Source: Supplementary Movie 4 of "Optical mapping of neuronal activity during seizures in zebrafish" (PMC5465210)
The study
The authors use a calcium sensor expressed in all neurons to record brain activity in zebrafish larvae given pentylenetetrazole (PTZ), a standard convulsant drug, and film tail movement at the same time.

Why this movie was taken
It is the 15 mM PTZ example in a set that also has a control larva and a 1 mM PTZ larva. A single 4-day-old Tg(elavl3:GCaMP6s) larva is seen from its dorsal side, head at the top. The head is held in agarose and the tail is free; no paralysing agent is used. GCaMP6s (shown in grey) gets brighter when neuronal calcium rises; the sensor is also in spinal cord neurons, which makes the tail visible. Wide-field fluorescence, not optically sectioned, one panel. The movie covers 30 s; whole-larva recordings were made at 33 Hz, but many frames in the file are repeats. Displayed with gamma 0.4 so that both the brain and the dim tail can be seen. No clock or scale bar is given.

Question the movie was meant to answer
In 15 mM PTZ, how do brain fluorescence and tail position behave over time, and is there any relation between them?

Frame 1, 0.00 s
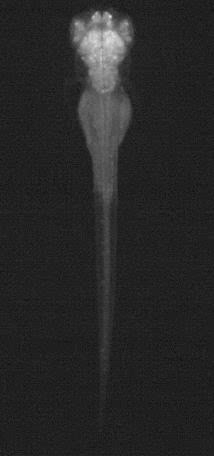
The larva's brain and spinal cord form one motor chain, and GCaMP6s in nearly all its neurons reports calcium that enters as they fire. From the nose back lie the small paired forebrain between the eyes, the broad optic tecta of the midbrain, then the cerebellum and hindbrain tapering to the spinal cord, which runs as a faint line down the tail. Normally, hindbrain reticulospinal neurons drive spinal circuits, which contract trunk muscle on alternating sides to produce short swims, while GABA and glycine inhibition keeps excitation local and brief. PTZ blocks GABA-A receptors, so excitation can recruit whole networks; the experiment asks whether the resulting brain-wide calcium surges coincide with tail movement, which the unparalysed tail can reveal.

At this moment the tail lies straight along the body axis, so the trunk muscles show no lateral bend. The tecta are brightest, the hindbrain is dimmer, and the two sides are roughly matched. That pattern probably reflects how densely labelled neurons are packed as well as their calcium, and the gamma display compresses differences, so one frame cannot separate rest from a lull between seizures. The glow of the belly is probably largely yolk and gut autofluorescence or scattered light, rather than neuronal calcium.

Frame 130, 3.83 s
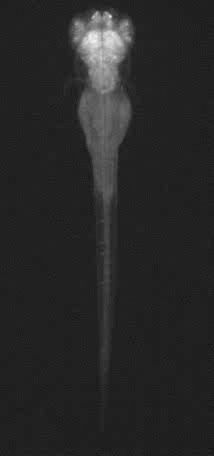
The larva's spinal motor circuits fire a swim lasting just over a second, and calcium rises through the midbrain and hindbrain with it. The tail is straight at 0.12 s, beats from 0.18 to about 1.3 s and is straight again by 1.37 s. Its blurred fan leans to one side at 0.42 s, to the other at 0.65 s and back at 0.83 s, so trunk muscle contracts on alternating sides rather than holding a slow bend.

Brain calcium starts to climb within about 0.2 s of the first beat and peaks at 1.6–2.0 s, just after the tail stops. With the gamma undone, the cerebellum and hindbrain gain roughly 40% and the tecta 30–60%, while forebrain and cord gain about 10% or less. The signal then falls while the tail rests: by 3.83 s the hindbrain has lost most of its gain and the tecta part of theirs, as expected if firing stopped and GCaMP6s is slowly decaying. The larva thus swims together with a moderate, self-limiting brain-wide discharge. The network burst may drive the swim, or motor commands and feedback from the tail may load the brain; this sensor is too slow to order them.

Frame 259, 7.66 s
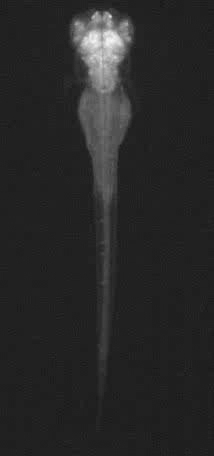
The larva's hindbrain and spinal circuits drive a second, longer swim, and the brain again loads with calcium and then partly clears it. The tail is straight until 4.39 s, beats from 4.45 to about 6.3 s, with one wide sweep near 5.93 s, and is straight again afterwards. Larval bouts normally last a few tenths of a second, so 1.8 s is either a prolonged bout or several run together. The tail bends to both sides throughout, so left-right alternation survives. In other work on larvae of this age, blocking glycine disturbs the tail-beat rhythm, whereas blocking GABA-A at 3 days does not (PMC7029186), so PTZ would be expected to spare it.

Brain calcium is at its lowest as this swim begins, rises by about 4.6 s and peaks near 6.5 s. The cerebellum and hindbrain gain about 40%, the tecta 20–30% and the cord roughly 15%, with little change in the forebrain. By 7.66 s, with the tail at rest, the signal is falling again. The same pairing as in the first episode suggests that brain discharge and swimming are linked, and that inhibition, or another brake, can still end each discharge within seconds.

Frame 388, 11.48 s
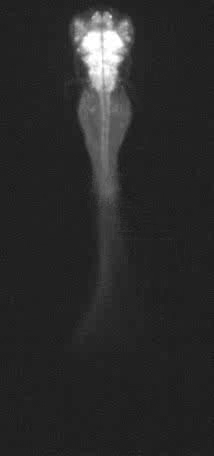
The larva's brain now enters a seizure that grows out of a third swim, recruiting midbrain, hindbrain and then spinal cord on both sides. The tail is straight at 8.72 s and beating at 8.78 s, and brain calcium starts to climb within about half a second, as in the earlier episodes. This time it does not turn over. The tecta rise fastest near 10.3 s, the cerebellum and hindbrain near 10.8 s and the cord, visible as paired stripes, near 11.5 s. That head-to-tail order resembles other PTZ work (PMC6424556), although early saturation of the tecta could advance their apparent timing.

Movement changes as the hindbrain is recruited. Beats stay swim-sized until 10.45 s; then trunk muscle throws the tail to about a right angle on one side at 10.50–10.62 s, the other at 10.68 s and back at 10.74 s, with a near-straight pause around 10.9 s and another run of right-angle bends from 11.04 to 11.34 s. With GABA-A inhibition blocked, recurrent glutamatergic excitation probably spreads through regions that had earlier discharged and recovered, converting swimming into convulsive bending. The forebrain and eyes brighten by only about a third, perhaps largely from scattered light, so strong forebrain recruitment is not evident.

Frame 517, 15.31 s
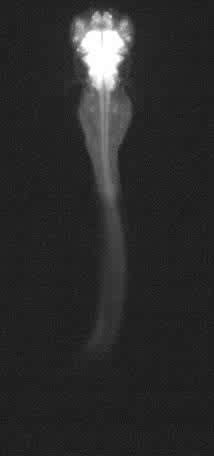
The larva's seizure is sustained and still deepening in the hindbrain, while its motor system keeps driving the tail. GCaMP6s faded within seconds after the two earlier discharges. Here the hindbrain keeps brightening and by 15.31 s approaches the saturated tecta, with only its caudal end still below the display limit, so its neurons are probably still firing heavily. The paired spinal stripes are clearly brighter than at 11.48 s. The forebrain reaches about 1.6 times its starting fluorescence, but the eyes rise by about half, so much of this may be light scattered from the midbrain; the forebrain still lags far behind.

The deep bends of 11.0–11.3 s give way to smaller beats to both sides from about 11.6 to 13.5 s. A single exposure catches a wide sweep to about a right angle at 13.65 s, and another volley of large strokes falls between 14.0 and 14.5 s. By 15.31 s the tail is only gently curved and blurred. Trunk muscles therefore contract in bursts against steadily rising brain calcium. Reticulospinal drive probably waxes and wanes within the seizure, and GCaMP6s is too slow to follow each bend, so calcium level does not predict tail position from moment to moment.

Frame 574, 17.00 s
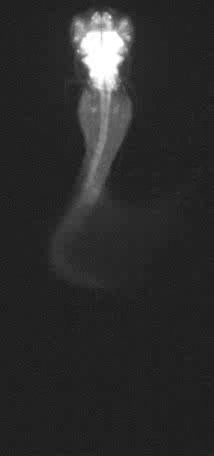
The larva's motor system returns to convulsive bending, now even deeper than the right-angle bends at the seizure's start, while calcium stays high in the midbrain and hindbrain. Trunk muscle folds the tail about a right angle to one side by 15.9 s, curls it further to the other at 16.14 s and back at 16.20 s. After about half a second of shallower beats, it bends the tail into a U at 16.91 s, with the tip pointing toward the head. By 17.00 s the tail has been thrown to the opposite side. Such deep bends suggest strong recruitment of motor neurons, as in escape or struggling, though these views cannot identify the program.

The spinal circuits still have left-right order, since one side's contraction dominates at each extreme. At 17.00 s the tip curls back against the rostral bend, so segments along the cord are probably active at different phases, rather than all contracting together. Glycinergic inhibition may preserve this pattern. The tecta and most of the hindbrain are saturated, so any added calcium surge with these bends would be hidden; the unsaturated cord brightens only slightly, and the forebrain is still much dimmer.

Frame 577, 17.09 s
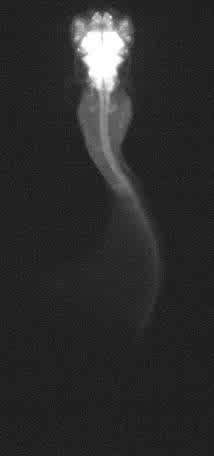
The larva's spinal circuits are switching the dominant contraction from one side of the trunk to the other within tens of milliseconds. The tail leans to one side at 17.00 s. At 17.03 s a single exposure catches two tail outlines, one thrown out sideways and one with its tip trailing the opposite way, and by 17.06 s the trunk and tail bend to the other side. The 17.09 s view looks like a repeat, so it does not show a held posture.

The new shape roughly mirrors that at 17.00 s, tip trailing again, which supports alternating bends that travel tailward, although water drag on the tip would add to the curl. Strokes this fast probably mean that the earlier, widely spaced bends sampled many unseen beats.

The midbrain and hindbrain remain saturated and the spinal stripes bright, with no visible calcium step as the side switches. GCaMP6s is too slow to resolve single strokes.

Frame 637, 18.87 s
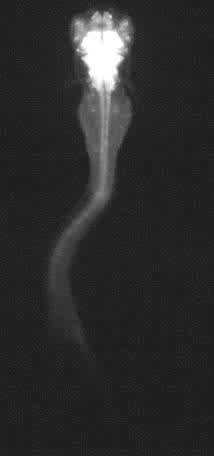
The larva's motor output weakens and then surges again within about a second, while its midbrain and hindbrain stay loaded with calcium. From 17.39 to 17.98 s the trunk muscles make only shallow bends, and at 17.69 s the tail is gently curved with little blur, so it is briefly moving slowly or turning. Deep bending then returns: the tail folds roughly at a right angle to one side at 18.28 s and to the other at 18.58 s, then forms an S at 18.87 s with its blurred tip trailing. The S again fits bends travelling tailward.

Reticulospinal or spinal drive probably comes in clusters inside the continuing seizure, perhaps as bursting networks fatigue and recover, although views this far apart miss individual strokes. The saturated tecta and hindbrain show no clear fading, and the spinal stripes stay bright, so firing has probably not stopped. Saturation would hide calcium fluctuations matching these clusters, so their absence here is not evidence against such a link.

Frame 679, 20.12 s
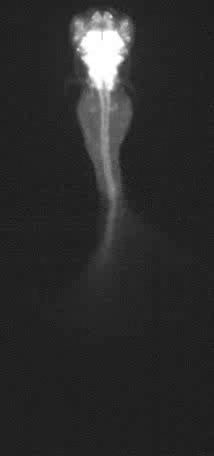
The larva's spinal circuits drive a burst of fast, very deep tail beats after a slower moment: from 18.87 to about 19.15 s the tail keeps leaning to one side with little blur. At 19.23 s trunk muscle curls it into a U on that side, by 19.29 s throws it to the other, and by 19.41 s has curled it into a U there. Near 19.5 s a single exposure smears the tail into a fan reaching wide on both sides. If that exposure lasts no more than one 33 Hz camera frame, the tail crosses within about 30 ms, or roughly 17 beats per second or more, compatible with the 20–40 per second reported for larvae (PMC7029186).

Alternation therefore survives into the seizure. From 19.70 to 19.94 s the tail is then on one side in five successive views about 60 ms apart. Views this close to the beat period could repeat one phase, but two show little blur, so the tail probably lingers there. It is thrown to the opposite side by 20.06 s and is blurred across the midline at 20.12 s.

The midbrain and most of the hindbrain remain saturated, and the cord's brightness does not step up with this burst.

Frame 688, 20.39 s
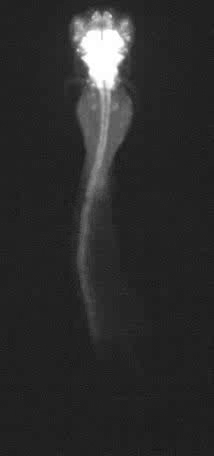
The larva's spinal circuits continue large tail beats until 20.30 s, then the tail passes through a much shallower posture about 60 ms later. Trunk muscle throws the tail roughly at a right angle to one side at 20.18 s and to the same side again at 20.30 s. Between them, at 20.24 s, one exposure holds a clear outline on that side and a fainter fan reaching across to the other, so alternation continues. The tail apparently lingers longer on the favoured side, which may mean stronger contraction there, although sampling near the beat period could also catch the same phase repeatedly.

At 20.36 s the tail leans only slightly that way, with a narrow blur, and at 20.39 s it is still shallow, with its tip trailing back and a faint sweep toward the other side. Two views this close together fit either a weak stroke or the return phase of a strong one, so they do not show that motor drive has fallen. The midbrain and most of the hindbrain remain saturated and the spinal stripes are bright, with no calcium change on this timescale.

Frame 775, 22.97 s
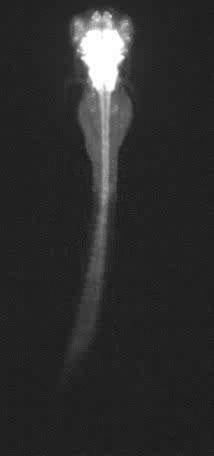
The larva's spinal cord and caudal hindbrain take on a further load of calcium, while the tail bends almost only to one side. Between about 20.5 and 22.2 s the paired spinal stripes brighten by roughly a third, having been nearly steady just before, and the last unsaturated part of the hindbrain fills to the display limit. The forebrain starts to brighten from about 21.5–22 s, and the dark cleft between the tecta disappears. The eyes and belly hardly change and the head stays still, so this looks like a second step of recruitment rather than lighting or movement, although scattered light may help to fill the cleft.

Trunk contraction stays biased throughout. After wide, blurred sweeps at 20.47–20.59 s, the tail moves slowly in smooth, sharply outlined bends on one side until about 21.8 s. Strokes to about 60 degrees on that side follow at 21.96 and 22.14 s, and a fan reaching both sides at 22.79 s shows crossing persists. By 22.97 s the rostral trunk is nearly straight. Slow one-sided bending during rising cord calcium suggests stronger, less rhythmic drive to one side, perhaps a tonic phase. It also argues against failing spinal activity as the reason for the slower movement.

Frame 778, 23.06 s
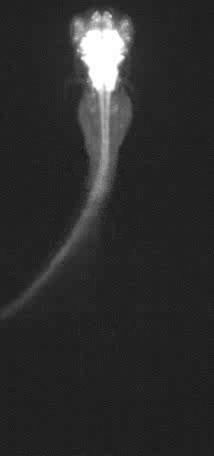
The larva's trunk muscle contracts strongly on one side, ending the weak posture of 22.97 s within about 30 ms. By 23.00 s the tail has swung into a wide, smooth curve toward the side where its end was already bending, with its tip out of view. A faint haze toward the midline fits the tail sweeping out during the exposure, then slowing near the end of the stroke. The 23.06 s view looks like a repeat, so it does not show a held contraction.

The tail makes one continuous C along its length, without the trailing tip seen earlier. The tailward wave may have already reached the tip, or many segments on that side may be contracting nearly together. A single posture cannot separate these.

The motor system can therefore still produce a large, fast stroke, which argues against severe muscle fatigue. The saturated midbrain and hindbrain and the bright spinal stripes show no accompanying calcium step.

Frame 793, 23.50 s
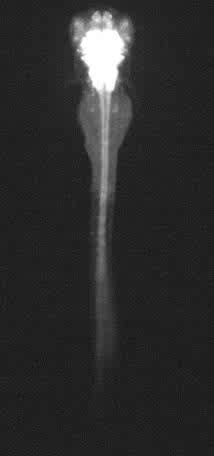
The larva's spinal circuits turn the large C-bend into a brief volley of alternating strokes that stays strong and then stops abruptly. By 23.15 s trunk muscle has thrown the tail into a deep curve on the opposite side. At 23.20 s a fan spans from the first side to the midline. At 23.26 s the tail is back near the midline with a faint fan farther out on the second side, and at 23.32 s it is in another curve there, about as deep as at 23.15 s. Bends then collapse to a shallow lean at 23.38 s, a slight S at 23.44 s, and a nearly straight trunk with only a narrow blur near the tail's end at 23.50 s.

A large C-bend and counter-bend resemble an escape or vigorous swim bout, here lasting about half a second, so the seizing brain may be triggering discrete motor episodes. Left-right switching clearly persists. The midbrain and hindbrain stay saturated, the spinal stripes stay at their new high level, and the forebrain continues to brighten slowly, so the volley ends without any visible fall in calcium, though saturation could hide changes in the brain.

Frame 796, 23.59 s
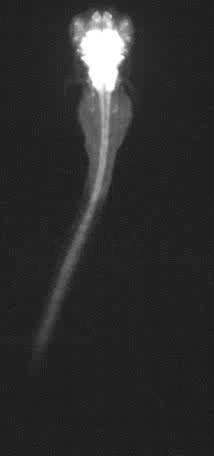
The larva's spinal circuits restart a strong stroke within about 60 ms of the tail being nearly straight. At 23.56 s a single exposure holds a clear tail outline swung roughly 45 degrees to one side, plus a faint fan reaching back just past the midline. The tail therefore probably started slightly on the other side, whipped across and slowed at the end of the stroke, although the blur cannot prove that order.

By 23.59 s trunk muscle holds only a shallower bend on the same side, with little blur except near the tip. At the fastest beat rate inferred earlier, the tail could have crossed over by now, so the opposing contraction may be weak or late, leaving it to recoil slowly. The fading at 23.50 s was thus a brief dip rather than a lasting stop, fitting irregular, clustered motor drive.

The saturated midbrain and hindbrain and the bright spinal stripes show no calcium change with this stroke.

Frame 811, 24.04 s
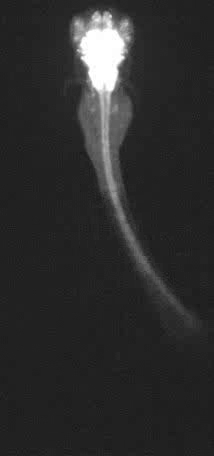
The larva's spinal circuits rebuild the drive into full-sized strokes that alternate between the two sides. The tail is still on the first side at 23.68 s, blurred into a fan, and at 23.74 s, bent only moderately. At 23.80 s one exposure smears it from roughly a right angle on that side to near the midline. It is then on the other side at 23.86 s, back on the first at 23.92 s, and in a clear right-angle bend on the second at 23.98 s, with a fainter outline near the midline. By 24.04 s the tail has eased to a moderate, nearly sharp curve, probably slowing or turning.

Trunk muscle on each side can therefore still contract strongly, and crossed inhibition still separates the sides. Changing sides in successive views about 60 ms apart means at least eight beats per second, and faster if beats fall between views. Strokes on the second side look deeper late in this volley, but sampling this coarse cannot establish a shift of bias.

The midbrain and hindbrain stay saturated and the spinal stripes bright and level, so calcium shows no visible counterpart to these strokes.

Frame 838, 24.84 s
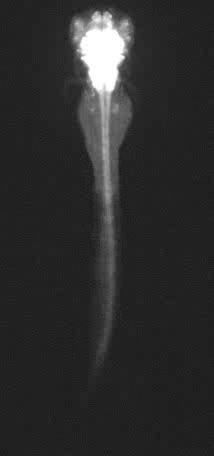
The larva's spinal circuits let this volley fade, keeping left-right alternation as the strokes shrink. From 24.04 s trunk muscle makes one more deep bend on the same side at 24.10 s, and has swung the tail to the opposite side by 24.15 s, with its tip smeared into a fan. The tail leans that way only shallowly at 24.30 s, bends moderately back at 24.45 s, and then makes small excursions. By 24.84 s the trunk is almost straight, with only a narrow blur and a slightly trailing tip.

Strong bends giving way to weak ones repeats the pattern that ended at 23.50 s, supporting clustered motor drive. In other larval zebrafish work, weaker swimming drops the large, fast motor neurons while smaller ones stay active; falling reticulospinal drive could do that here, though muscle or spinal fatigue is also possible. Views this far apart cannot show whether beat rate falls too.

The midbrain and hindbrain remain saturated and the spinal stripes level, so weakening movement has no visible counterpart there. The forebrain meanwhile brightens by roughly a tenth, so its calcium is rising as motor output falls.

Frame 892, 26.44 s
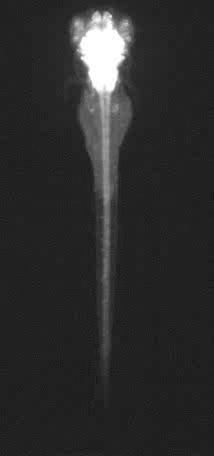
The larva's motor system makes one last strong contraction and then winds down until the tail lies straight, its first such rest since the seizure began. Within about 30 ms of the near-straight posture at 24.84 s, trunk muscle throws the tail far to one side, and by 24.93 s to roughly a right angle. The tail stays on that side through 24.98 s, and unwinds through a slow lean to a slight S by 25.10 s. That stroke, without a counter-bend in these views, looks more like a sustained one-sided contraction than a swim beat. Only shallow movements follow from 25.3 to 25.8 s, then one moderate bend at about 25.93 s with little blur, before the tail relaxes and is straight by 26.44 s.

Calcium no longer behaves alike everywhere. The spinal stripes, level until about 25 s, begin to dim slightly, whereas the forebrain gains about another tenth and the midbrain and hindbrain stay saturated. Falling cord calcium alongside waning bends suggests that spinal activity is really declining, through weaker reticulospinal drive, fatigue or depolarisation block. The late strokes show that muscle can still contract, so muscle failure is unlikely.

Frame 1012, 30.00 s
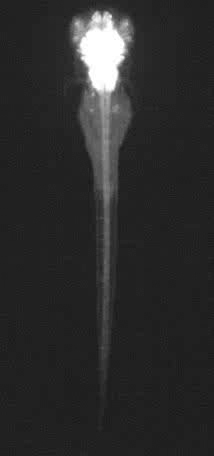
The larva's motor system stays quiet for the last three and a half seconds, while calcium in its spinal cord falls and its forebrain reaches its highest level. The tail is nearly straight and unblurred in views about 60 ms apart from 26.5 s to 30.00 s, so this is a real pause rather than a dip between bursts like those at 23.50 and 24.84 s. In other work, PTZ larvae that pass into convulsive stages lose posture and move less (PMC3544809), which this may resemble.

The spinal stripes lose about a fifth of their brightness over these seconds, a clear and steady decline, as expected if spinal firing has largely stopped and GCaMP6s is unloading. The forebrain climbs slightly further and levels off near 28 s, while the eyes dim a little, so its high signal is not simply spreading light. The tecta and hindbrain are still saturated, hiding whether they too are falling. The cord therefore recovers first, as movement ends, and the forebrain last. Across the movie, each of three swims begins with a rise in brain calcium; two rises reverse, and the third grows into convulsive bending. Within that seizure, individual strokes show no matching calcium change.

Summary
The larva's brain drives spinal circuits that bend the tail from side to side, while GABA and glycine inhibition normally keeps excitation brief and local. PTZ weakens the GABA-A part. The larva swims from 0.18 to 1.3 s and from 4.45 to 6.3 s, and each time calcium in the midbrain and hindbrain rises by about 20–60%, peaks as the swim ends and falls back. A third swim begins at 8.78 s with a rise that does not reverse: the tecta climb fastest near 10.3 s, the hindbrain near 10.7 s and the cord near 11.5 s. This probably reflects runaway recurrent excitation.

As the hindbrain is recruited, swimming becomes convulsive: right-angle bends at 10.5–11.3 s, then volleys of strokes, often alternating, near 14, 16–17, 18.3–20.6 and 23–24.1 s. Preserved alternation suggests that crossed glycinergic inhibition still works. From 20.5 to 22.2 s the cord gains another third while the tail bends mostly to one side, and from about 22 s the forebrain brightens too. After a last one-sided bend at 24.9 s movement winds down, the tail lies straight from about 26.5 s, and cord calcium falls while brain signal stays high.

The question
The movie shows a clear relation in this larva. Brain fluorescence makes two moderate, reversible rises and one large, sustained one. Each starts within about half a second of the tail starting to beat, and the tail is straight between them. The largest bends begin when the hindbrain rises most steeply.

The coupling is to episodes, not strokes: within the seizure the tail volleys and pauses without visible calcium change, and it is still at the end while brain signal remains high. Saturation hides fluctuations in the midbrain and hindbrain, and the sensor is too slow to say whether brain or movement leads. In the 1 mM larva's movie, clusters of tail swings also coincide with brain rises, and the control larva's shows small swings and no such surge. One seizure in one larva cannot establish cause or a dose effect.

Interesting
1. The tail becomes still while the cord loses about a fifth of its brightness (26.44–30.00 s), yet the forebrain stays high. Spinal activity may end first, because reticulospinal neurons stop driving it or enter depolarisation block. I am confident of the cord's decline, not of its cause. Recording reticulospinal and motor nerve activity together, with unsaturated imaging, would locate the failure.

2. The forebrain brightens by about 70% between 21 and 28 s, while the eyes, close to the tecta, change by under a tenth. This is probably late recruitment, though scattered light could add to it; my confidence is moderate. In other PTZ work the telencephalon was the least affected region and separated from caudal regions after seizures (PMC9139036). Light-sheet imaging of forebrain neurons, with and without severing their midbrain connections, would test it.

3. Paired spots flanking the cord behind the hindbrain emerge at about 11 s, as the seizure begins, and brighten further from about 22 to 26 s, while the surrounding belly does not. They could be peripheral neurons joining the seizure, or tissue reflecting brain light; confidence is low. Confocal imaging with ganglion markers, and a calcium-insensitive GFP control, would distinguish these.

